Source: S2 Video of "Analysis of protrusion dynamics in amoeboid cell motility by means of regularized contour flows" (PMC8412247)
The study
The authors develop software (AmoePy) that follows the outline of a crawling cell through time using virtual markers, computational points rather than membrane molecules, and apply it to Dictyostelium discoideum.

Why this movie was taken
It shows one of three example cells chosen to differ in motility. It is a starved AX2 cell expressing Lifeact-mRFP (filamentous actin), imaged by confocal microscopy at one image per second; playback is tenfold. Top left: cell on its whole-recording trace (grey), axes in µm. Bottom left: zoom. Fluorescence is in a pale-to-green colour map (darker green appears to be brighter signal). Red marks area gain, blue area loss; labelled black dots on the outline give contour positions θ. Right: scrolling kymographs of θ against time (s), with a black line at the current time: local dispersion (marker stretching rate; red positive, blue negative), local motion (µm/s; red positive, blue negative) and curvature (orange convex, green concave).

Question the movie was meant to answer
How do the cell's outline and position change over time, and where along the contour do expansion, contraction and curvature occur?

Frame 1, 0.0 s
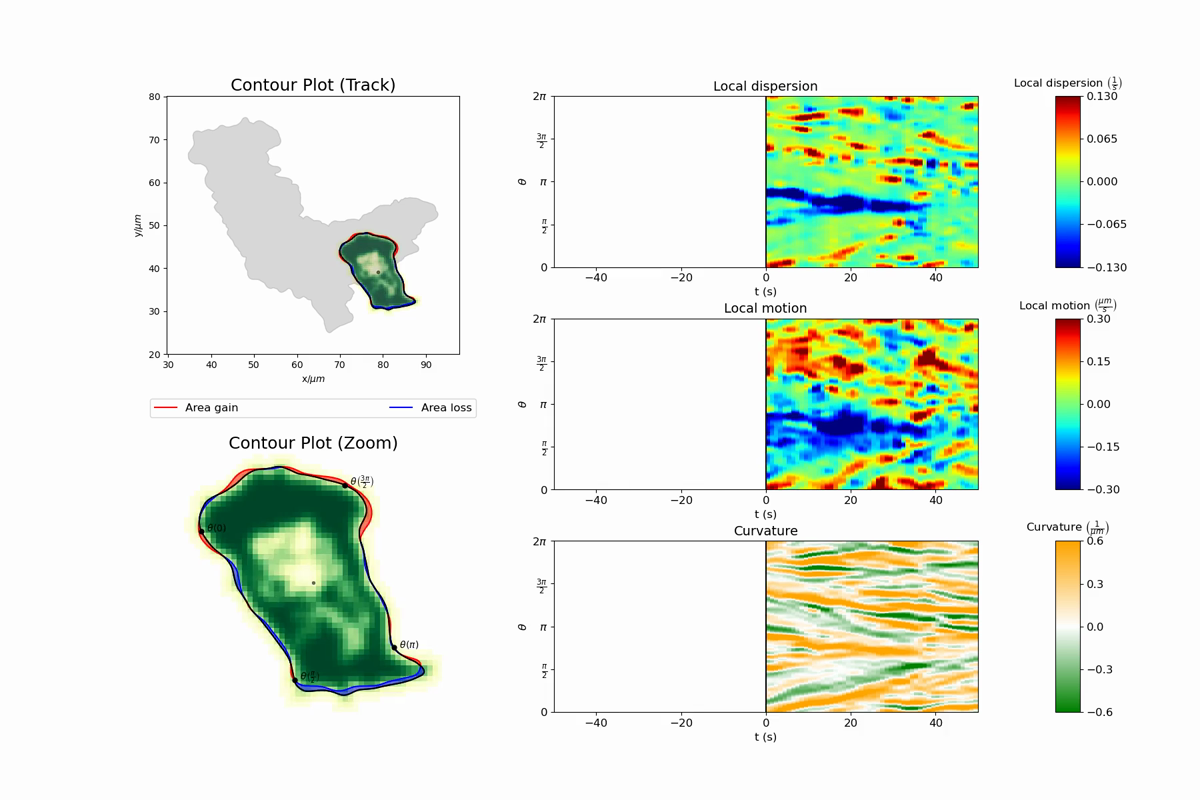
This is a single Dictyostelium amoeba that crawls by remodelling its actin cortex. In such cells, Arp2/3-driven branched actin assembly is known to push the membrane out at the front, while myosin II contracts the rear and sides; adhesion to the substrate turns this into net movement. Starvation starts development and typically makes cells more elongated, polarised and motile. Lifeact-mRFP reports filamentous actin only, so myosin and signalling have to be inferred. The experiment asks how extension and retraction are distributed around the outline and how that pattern shifts the whole cell.

The cell is already polarised, about 20 µm long. Its broad front carries a thick F-actin zone and is gaining area mainly at its two shoulders, near θ = 3π/2 and between there and θ = 0, so protrusion is split into local patches rather than one uniform push. The narrower tail, between π/2 and π, is losing area along its end and is also rich in F-actin, consistent with a contractile rear. The F-actin-poor interior is probably organelle-filled cytoplasm. The kymographs on screen place retraction and marker compression together at this tail, opposite patchy advance at the front, as expected of a rear that is more uniformly contractile than the front is protrusive.

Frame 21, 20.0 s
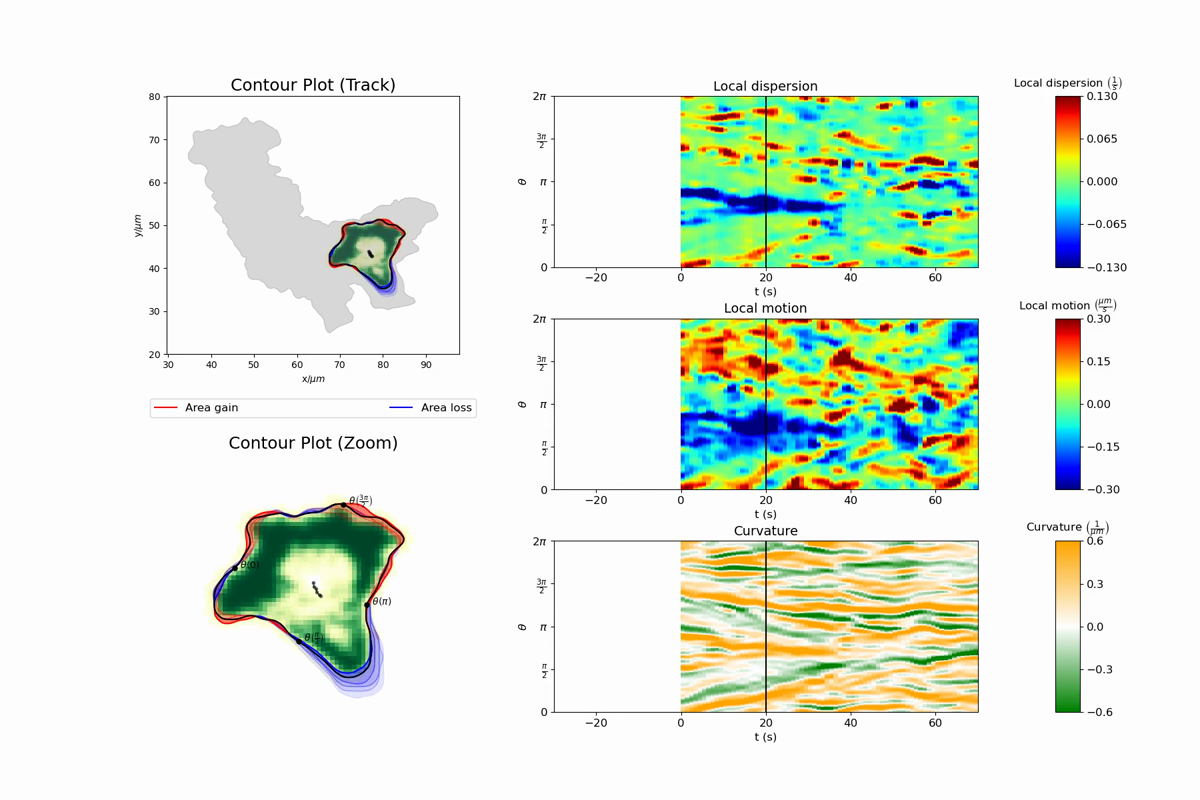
The cell is pulling in its tail while its front spreads sideways into two competing lobes. The tail end moves about 5 µm forward, with the area loss concentrated there and the fastest retraction at roughly 12–22 s, while the leading edge gains only about 3 µm. The cell therefore shortens and widens as its centroid advances about 5 µm. The sideways spike on the tail is absorbed first, then the whole end narrows and shortens, probably through myosin II contraction and release of adhesions, neither of which is labelled.

At the front, the lobe near θ = 0 grows early. Small bumps appear between the shoulders around 10 s, and the lobe between 3π/2 and π then extends to a point. Both lobes are F-actin-rich, consistent with separate sites of actin assembly. By 20 s the θ = 0 lobe is losing area on one side and gaining on the other, while the opposite lobe still expands, so the direction of travel is probably still undecided.

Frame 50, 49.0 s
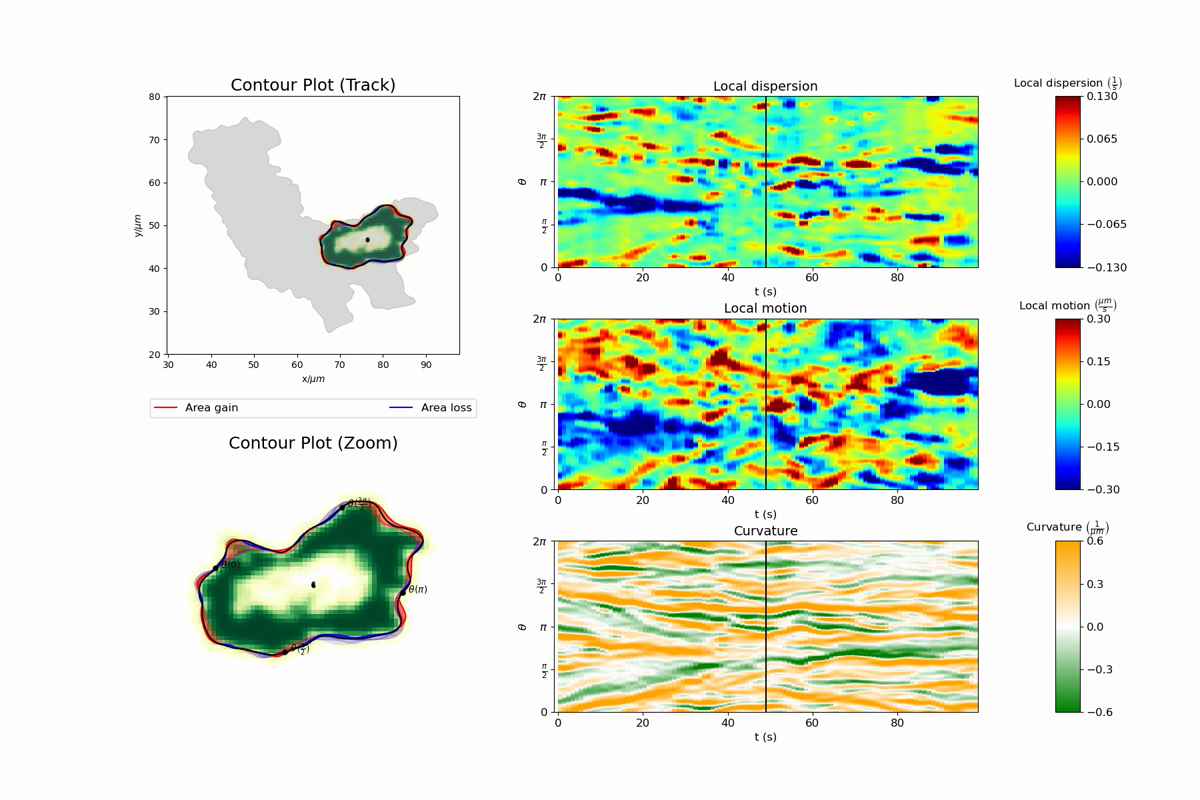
The cell finishes dismantling its old tail and turns into a two-ended cell lying across its former axis. The tail shortens to a stub by 30 s and is gone by about 39 s, when the sustained retraction and marker compression also end. Part of this flattening comes from the neighbouring notch near θ = π/2, which fills outward at about 34 s, so the old rear is not purely contracting.

Meanwhile the old leading edge pulls back between the lobes around 30 s, then bulges near 3π/2 in a burst at about 36–40 s, while the lobe tip toward π recedes. The cell is now about 22 µm long and its outline encloses roughly a fifth more area than at 20 s, yet its centroid barely moves late in the interval. Gains therefore exceed losses, but they lie on opposing sides, so the cell spreads rather than travels. F-actin lines nearly the whole cortex, so neither end is clearly the front. Rear identity has probably been lost, with the two ends competing.

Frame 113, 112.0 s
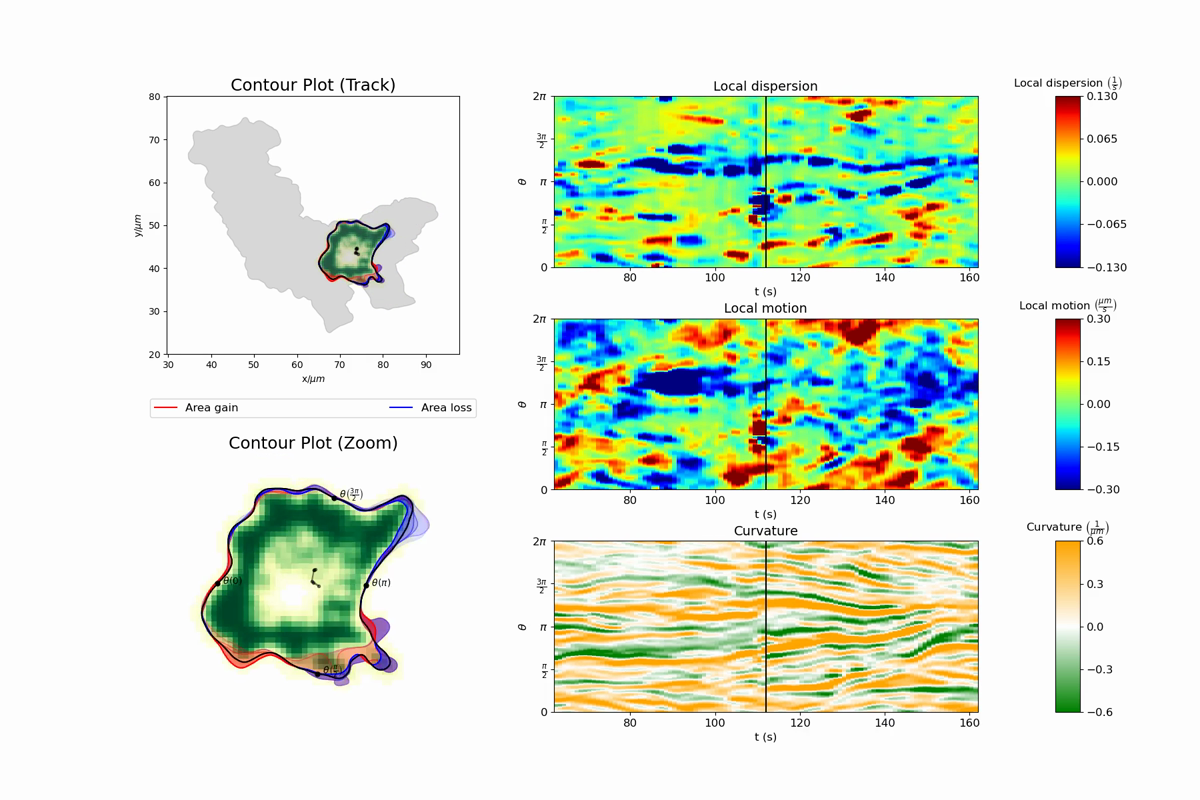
The cell settles the contest between its two ends by abandoning the arm between π and 3π/2, but only after extending it. Until about 80 s the arm advances while the flank between π/2 and π draws in, stretching the cell to roughly 30 µm with a narrow neck. The arm then reverses, retracting fastest at about 83–97 s, beyond the 0.3 µm/s scale limit, with marker compression at its end; its tip moves back about 11 µm. F-actin fills it as the pale interior withdraws into the body, consistent with a contracting cortex squeezing cytoplasm back; myosin II is a probable driver.

Contraction reaches well beyond the arm: the opposite end between θ = 0 and π/2 also pulls in at about 87–97 s, and the outline area falls by about 40% between 72 and 100 s. Cell volume is unlikely to fall that far, so the cell has probably lost spread area and become taller, moving material out of the confocal plane.

From about 93 s the flank between 3π/2 and 2π starts to bulge, and from about 100 s the now compact body spreads around θ = 0 to π/2, leaving an F-actin-rich spike of the old arm. This side is probably the new front. Near π/2–π at 109–112 s the outline leaps into an area with very little F-actin signal. The thin, pinched shapes suggest an outline-detection jump, although a bleb or faint protrusion beneath it cannot be excluded.

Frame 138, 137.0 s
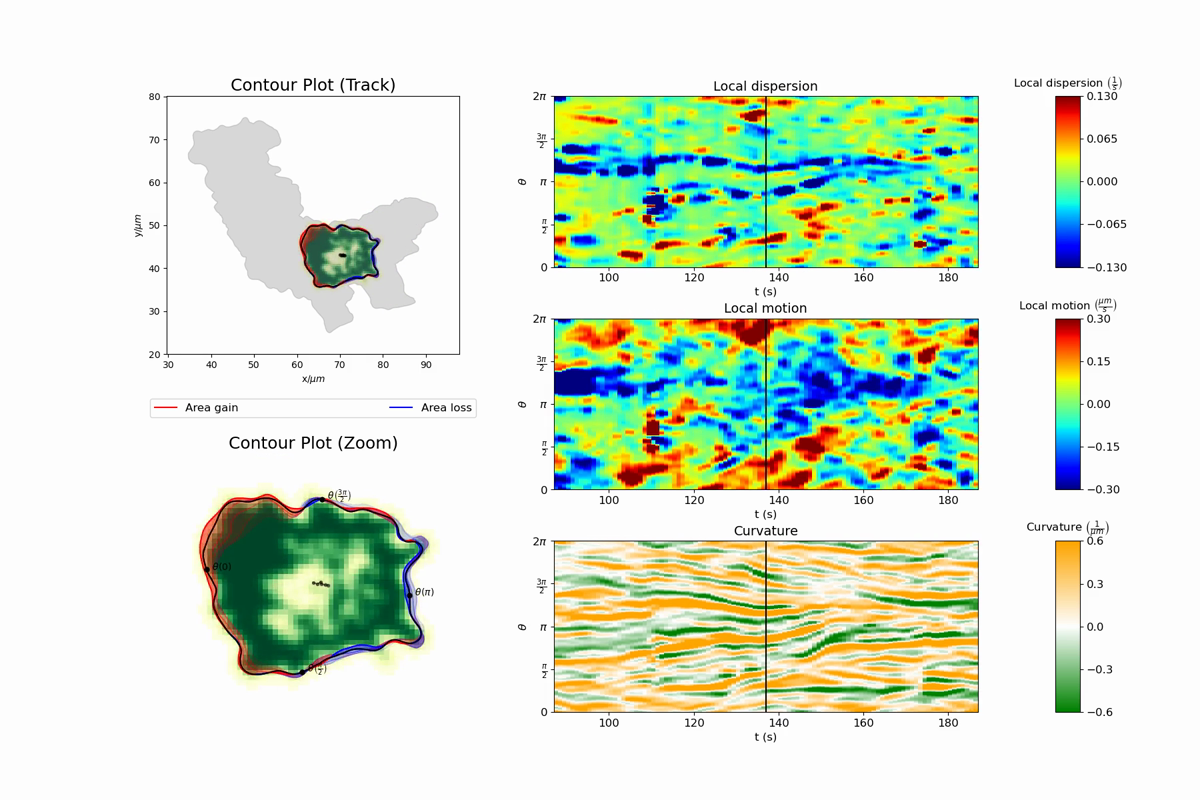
The cell adopts θ = 0 as its front and θ = π as its rear. Its centroid moves about 3–4 µm and its outline area grows by about a fifth, so it is re-spreading after the arm's collapse as well as travelling. F-actin at the front thickens from a rim into a broad cap by about 129 s, consistent with strong actin assembly there. The pale interior becomes smaller and patchier, though a change in the confocal plane could contribute.

The front still steers by local bursts: gain lies mainly between 0 and π/2 at 116 s, shifts toward θ = 0, then erupts between 3π/2 and 2π at about 130–137 s, above 0.3 µm/s and with markers stretching. The π/2 corner pulls back around 129 s, perhaps losing out to this new protrusion.

The rear keeps two F-actin-rich spikes, one left from the old arm and one at the corner where the outline had jumped, which F-actin has since filled; both shorten gradually as markers compress. That filling suggests a real protrusion lay beneath part of the jump. The concave edge between the spikes first fills outward around 120 s, then retracts. The spikes may be lingering adhesions, which are unlabelled.

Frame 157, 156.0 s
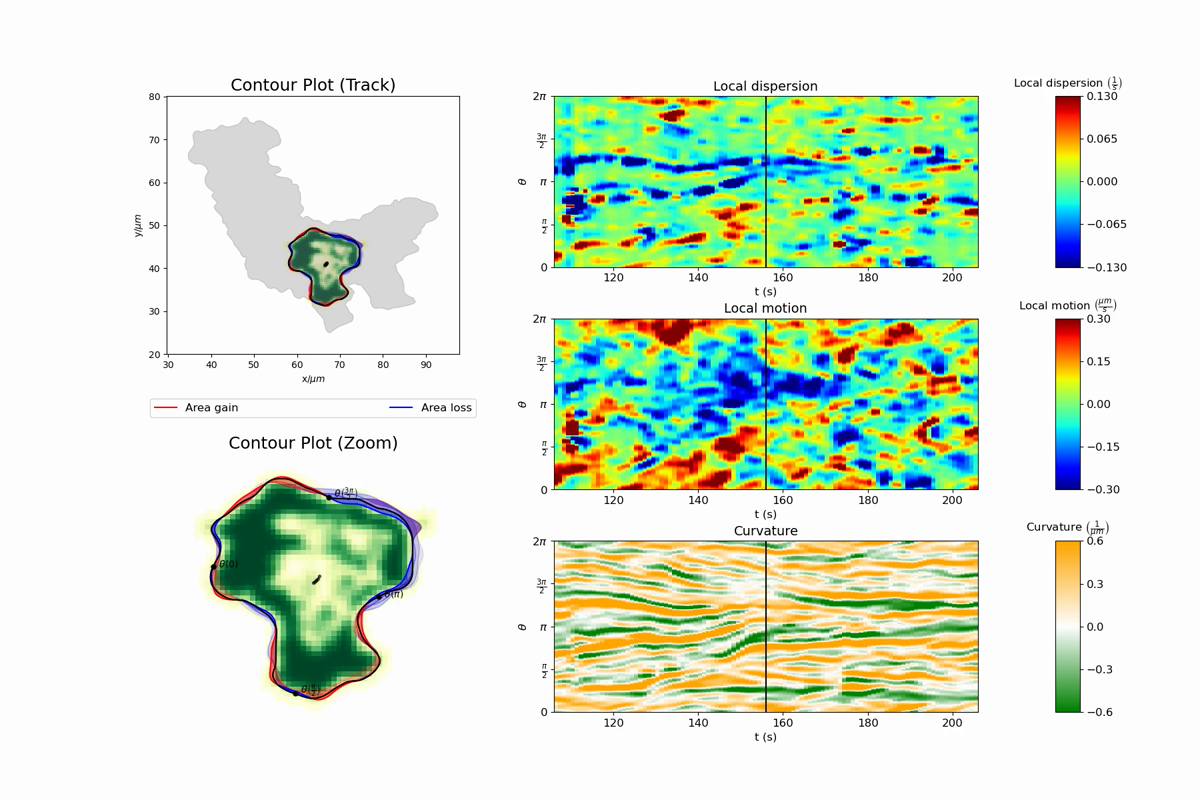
The cell turns again, sending out a new pseudopod near π/2: the corner that seemed to be losing out becomes the new protrusion. The burst between 3π/2 and 2π fades by about 143 s. The π/2 lobe then surges above 0.3 µm/s at about 145–150 s, with markers stretching nearby, and reaches roughly 4 µm beyond its old edge.

F-actin packs this lobe from the start, consistent with renewed local assembly. The pale interior extends into its neck only by 153–156 s, suggesting that cytoplasm follows. By 156 s the tip has nearly stalled, while the neck widens.

The rear retracts strongly between π and 3π/2, and the two spikes are absorbed, the one by θ = π lingering as a thin point until about 150 s, perhaps held by adhesion. The centroid shifts about 4 µm, bending toward the new lobe, while θ = 0 remains F-actin-rich but hardly advances.

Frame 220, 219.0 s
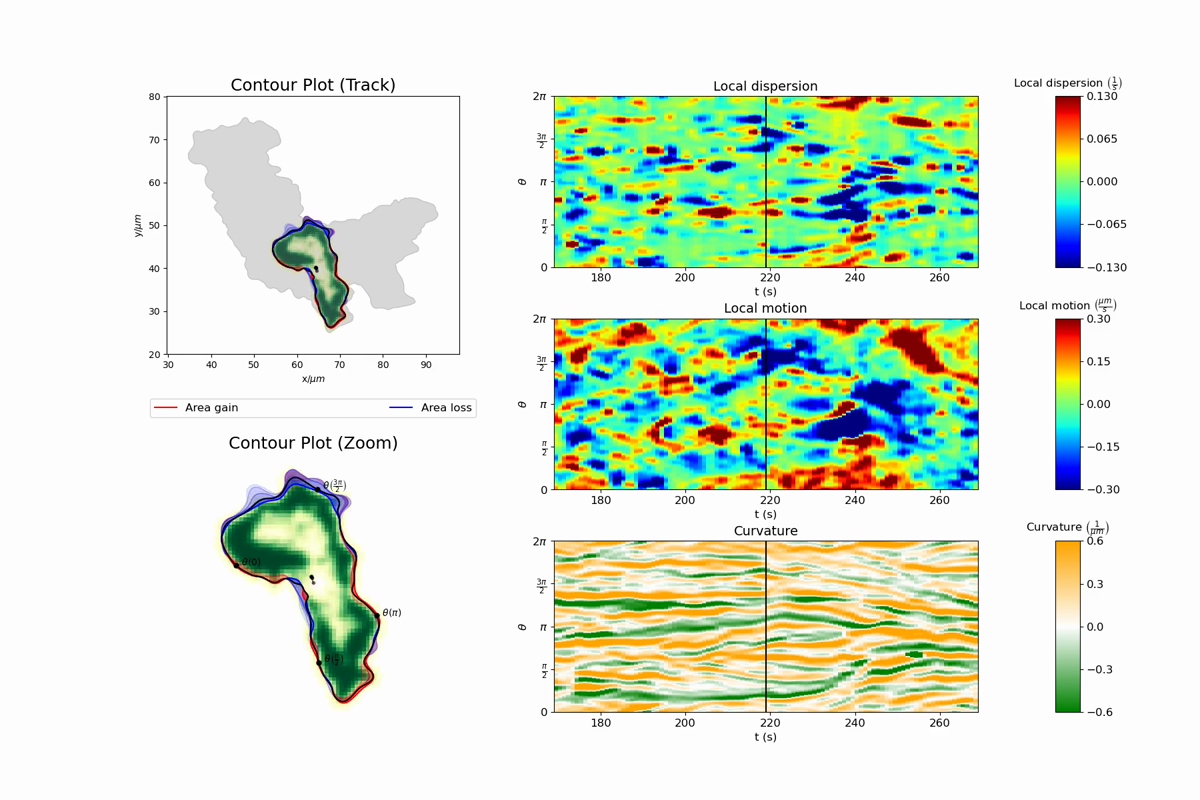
The cell stalls and is stretched between two ends again, so the π/2 pseudopod has not yet redirected the body as I suggested: over 63 s the centroid shifts only about 2 µm.

Retraction between π and 3π/2 ends the earlier rear by about 175 s. The π/2 lobe meanwhile broadens, and its tip pulls back around 177 s. Short bursts then alternate between the ends: the corner between 3π/2 and 2π gains near 188 s, then withdraws, while the lobe between π/2 and π surges at about 203–210 s with markers stretching. As its flanks draw in, the cell lengthens to roughly 25 µm, with a narrow waist.

F-actin is rich at both ends, consistent with competing assembly sites, neither of which has suppressed the other. By 219 s the edge near 3π/2 is retracting. The kymographs, which run ahead, show strong retraction between π/2 and 3π/2 from about 230 s, so the long arm will probably be abandoned, like the previous one.

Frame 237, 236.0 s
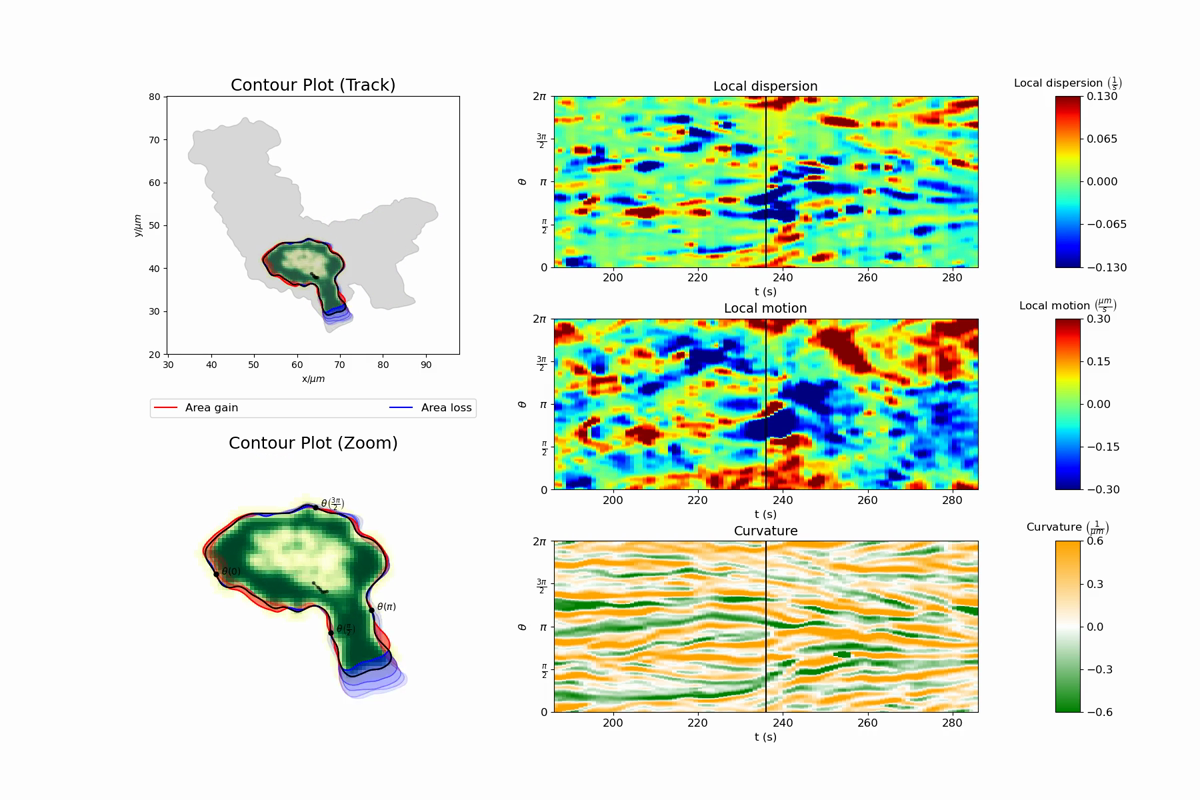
The cell is now resolving its tug-of-war by giving up the long arm between π/2 and π, as the kymographs suggested. First the opposite edge, near 3π/2, pulls in by some 4 µm until about 230 s, so both ends shrink in turn and the centroid shifts only about 2 µm.

The arm empties before it shortens. The pale interior reaches far into it at 222 s, breaks into patches by about 228 s and is gone by 236 s, while the flanks near π draw in and F-actin fills the arm. The tip stops advancing and flares into a corner, then retracts quickly from about 231 s, beyond 0.3 µm/s, with markers compressing. This order resembles the earlier arm's collapse and fits a cortex squeezing cytoplasm back, probably by myosin II, before adhesions yield.

The body rounds up around its interior and gains area around θ = 0 and toward π/2, perhaps partly from returning cytoplasm, making that side the likelier new front.

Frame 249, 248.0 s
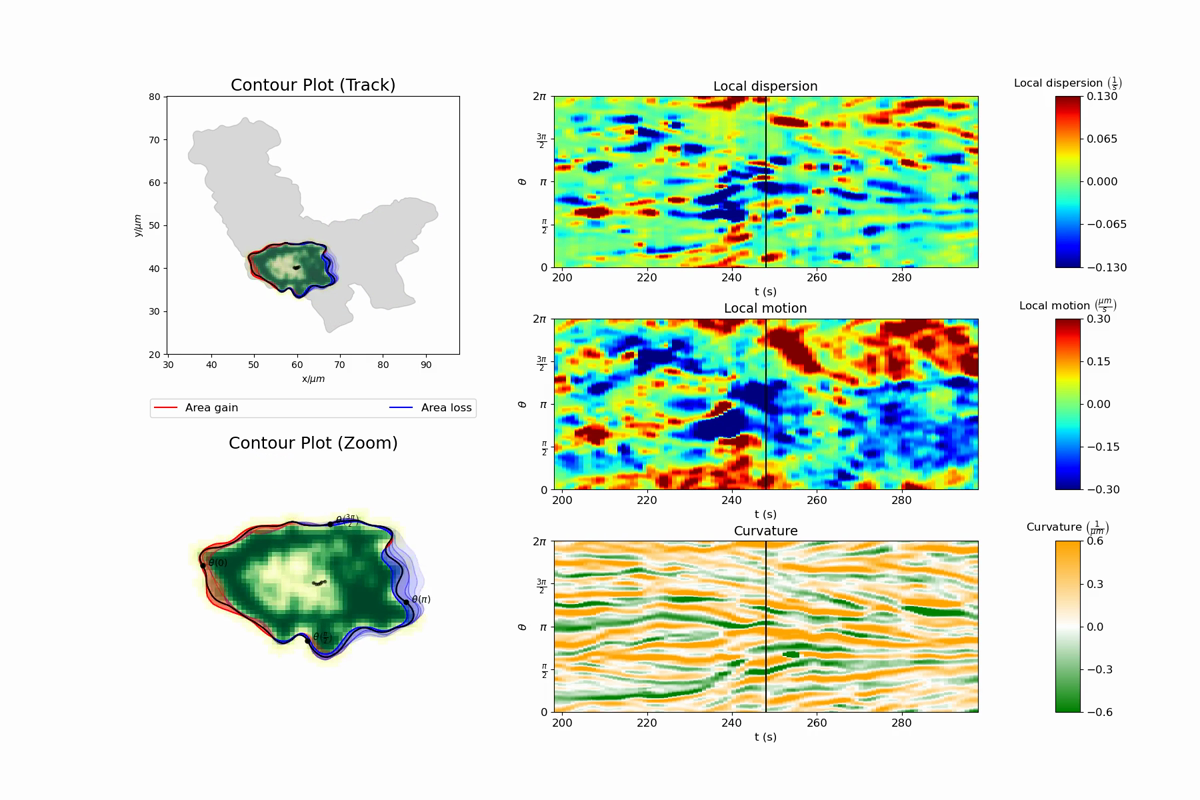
The cell completes the arm's collapse and repolarises, with its front around θ = 0 and its rear around θ = π. The arm is absorbed by about 242 s, with markers compressing strongly along it, and only small F-actin-rich corners remain. Area loss then moves to the adjoining flank between π and 3π/2, so contraction has spread from the arm to a whole side of the body, probably through myosin II.

The edge near θ = 0 advances about 3 µm and markers stretch between there and π/2. Early gain beside the arm's neck fits returning cytoplasm, but advance at θ = 0 continues after the arm is gone, which supports active protrusion as well. The centroid shifts about 4 µm, its path bending toward θ = 0. The pale interior lies toward this front, while a thick F-actin zone fills the rear.

